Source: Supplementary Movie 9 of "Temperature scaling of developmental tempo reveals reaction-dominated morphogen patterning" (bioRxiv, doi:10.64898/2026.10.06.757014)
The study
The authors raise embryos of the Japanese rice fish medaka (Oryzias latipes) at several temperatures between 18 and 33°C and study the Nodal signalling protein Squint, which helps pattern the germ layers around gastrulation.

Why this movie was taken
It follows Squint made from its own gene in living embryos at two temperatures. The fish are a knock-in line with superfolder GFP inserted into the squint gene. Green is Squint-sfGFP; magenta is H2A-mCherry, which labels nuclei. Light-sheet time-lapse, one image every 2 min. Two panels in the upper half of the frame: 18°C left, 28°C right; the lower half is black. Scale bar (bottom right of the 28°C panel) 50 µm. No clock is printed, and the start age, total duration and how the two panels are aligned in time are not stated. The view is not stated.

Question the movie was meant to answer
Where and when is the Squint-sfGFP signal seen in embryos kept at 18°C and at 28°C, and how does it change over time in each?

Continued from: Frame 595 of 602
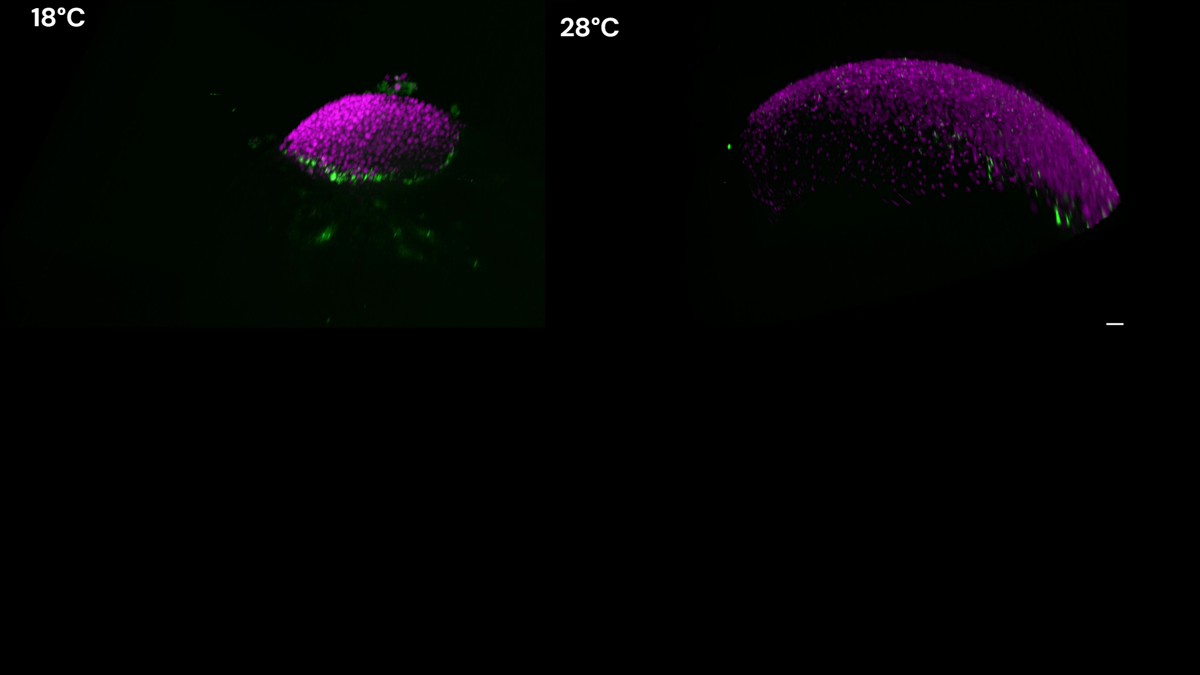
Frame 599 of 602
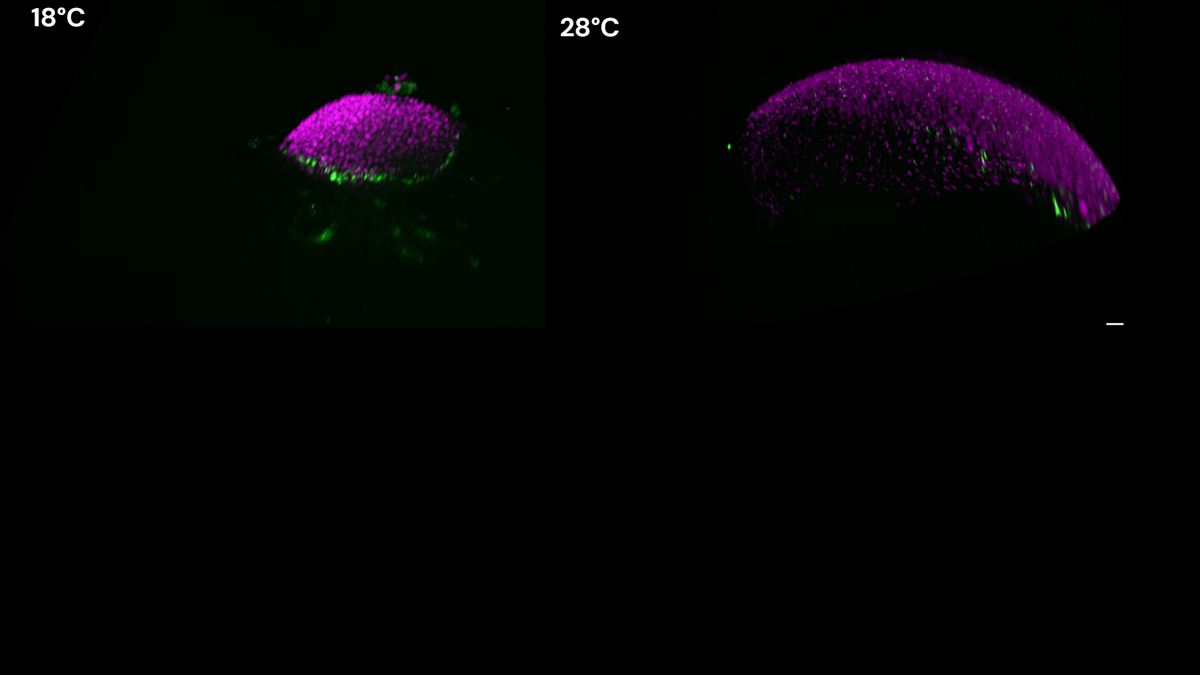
The 28°C embryo makes a brief, quick movement on top of its steady turning. In one image-to-image step of about 2 min, a belt of sparse nuclei along the yolkward edge becomes stretched in one oblique direction, and the nearest Squint streak shifts about 20 µm with the nuclei around it; the next step moves it less than 10 µm. Cells could not migrate or divide into place that fast, so this favours movement of the whole embryo or its surface over the convergence I offered last time. The stretching resembles the passing belts seen just before, and probably records motion during the scan rather than a distinct row of elongated cells. Rhythmic contractions, described in early medaka embryos, are a candidate cause, though no contraction is resolved here. The exposed nuclei carry almost no Squint-sfGFP, so late Squint still sits at a few sites near the dense blastoderm. One streak now overlaps a nucleus, which in this view does not show that Squint is inside it.

The 18°C embryo's Squint band and cap do not visibly change, as expected over only about one new image.

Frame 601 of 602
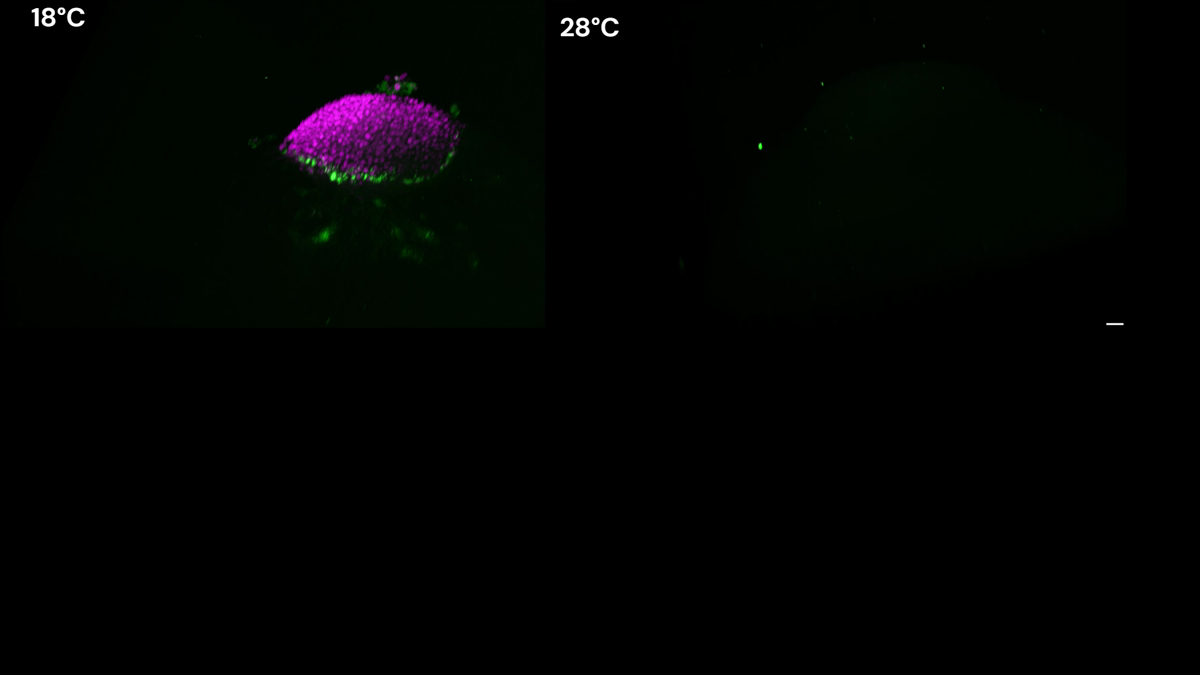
The 28°C embryo has not switched off Squint or lost its cells; its clip has probably looped back to the start. Between one image and the next, every H2A-mCherry nucleus and Squint-sfGFP streak disappears, leaving the faint, yolk-like outline and isolated speck of the opening frame. Histone-bound mCherry and a stable sfGFP fusion could not be cleared across a whole embryo in 2 min, and death or rotation would not restore that early view. This blank therefore says nothing about late Squint turnover: the last usable evidence is the few streaks near the dense blastoderm.

The 18°C embryo keeps its Squint band along the yolkward margin, and its cap does not visibly spread in this last image. It therefore ends with Squint at the margin before obvious epiboly, a state the 28°C embryo passed through hours earlier. Whether its band later fragments and fades as at 28°C remains untested here.

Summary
Squint, a secreted Nodal ligand, appears at the blastoderm margin in both embryos. In other fish it is made there and in the yolk syncytial layer, and drives Smad2-dependent mesendoderm genes.

Times below count distinct images at 2 min each, because the panels repeat images at different rates; the clips then cover about 12 h at 28°C and 7.7 h at 18°C.

At 28°C, H2A-mCherry nuclei emerge by about 0.7 h. Squint-sfGFP appears in marginal patches at about 2.3 h and forms a bright, nearly continuous band by 4.7 h. The margin then advances over the yolk at just over 1 µm per minute, carrying Squint with it. By 7.8 h the band has broken into clumps, and by about 10.6 h much of it has faded. A few streaks remain near 12 h, although embryo turning probably hides part of the margin. The blank panel at the end is the clip looping.

At 18°C, nuclei are visible from the start and become more numerous, consistent with division. Possible first Squint specks appear at about 2.2 h, slowly gain strength, and form a nearly continuous band by 7.6 h. This cap seems to flatten but never visibly spreads, so Squint precedes obvious epiboly in both embryos.

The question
The movie answers this partly. Where is clear: Squint-sfGFP is concentrated at the margin in both embryos, while most of the cap stays dark (frames 231, 383 and 595). At 28°C it rises (155–231), moves with the margin and fragments (307–453), then declines (453–595). At 18°C specks appear from about frame 175 and become a band only by frame 595. Assembly takes about 5 h against 1.5 to 2.5 h. However, each temperature has one embryo, the starts are not stage-matched, weak diffuse ligand could be missed, and the 18°C decline is not recorded. The early 18°C clumps outside the cap are probably not Squint; the later diffuse blotches over its yolk are unresolved.

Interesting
1. The 28°C band breaks into a few persistent sources during epiboly, and loses signal before the embryo tilts. Their stable order suggests that some cells keep producing Squint while others stop, perhaps through Lefty feedback. Confidence is high for fragmentation, moderate for selective shutdown; stretching and internalisation could contribute. Track single cells with a membrane label, image squint transcripts, and repeat in *lefty* mutants.

2. Band assembly seems two to four times slower at 18°C, depending on how a complete band is defined. Reporter-positive nuclei precede Squint by at least 2.2 h there, against roughly 1.6 h at 28°C. Squint timing may scale with overall development. Confidence is low to moderate, given one embryo each, uncertain 18°C onset, and times that assume no images were dropped. Test by timing Squint against cell cycles and epiboly in many staged embryos across temperatures.

3. Sparse nuclei uncovered late at 28°C carry almost no Squint, although streaks lie near the dense margin. If syncytial, these nuclei may not all support Squint production. Confidence is low because their identity is unknown. Test with layer markers, optical sections and squint in situ hybridisation.

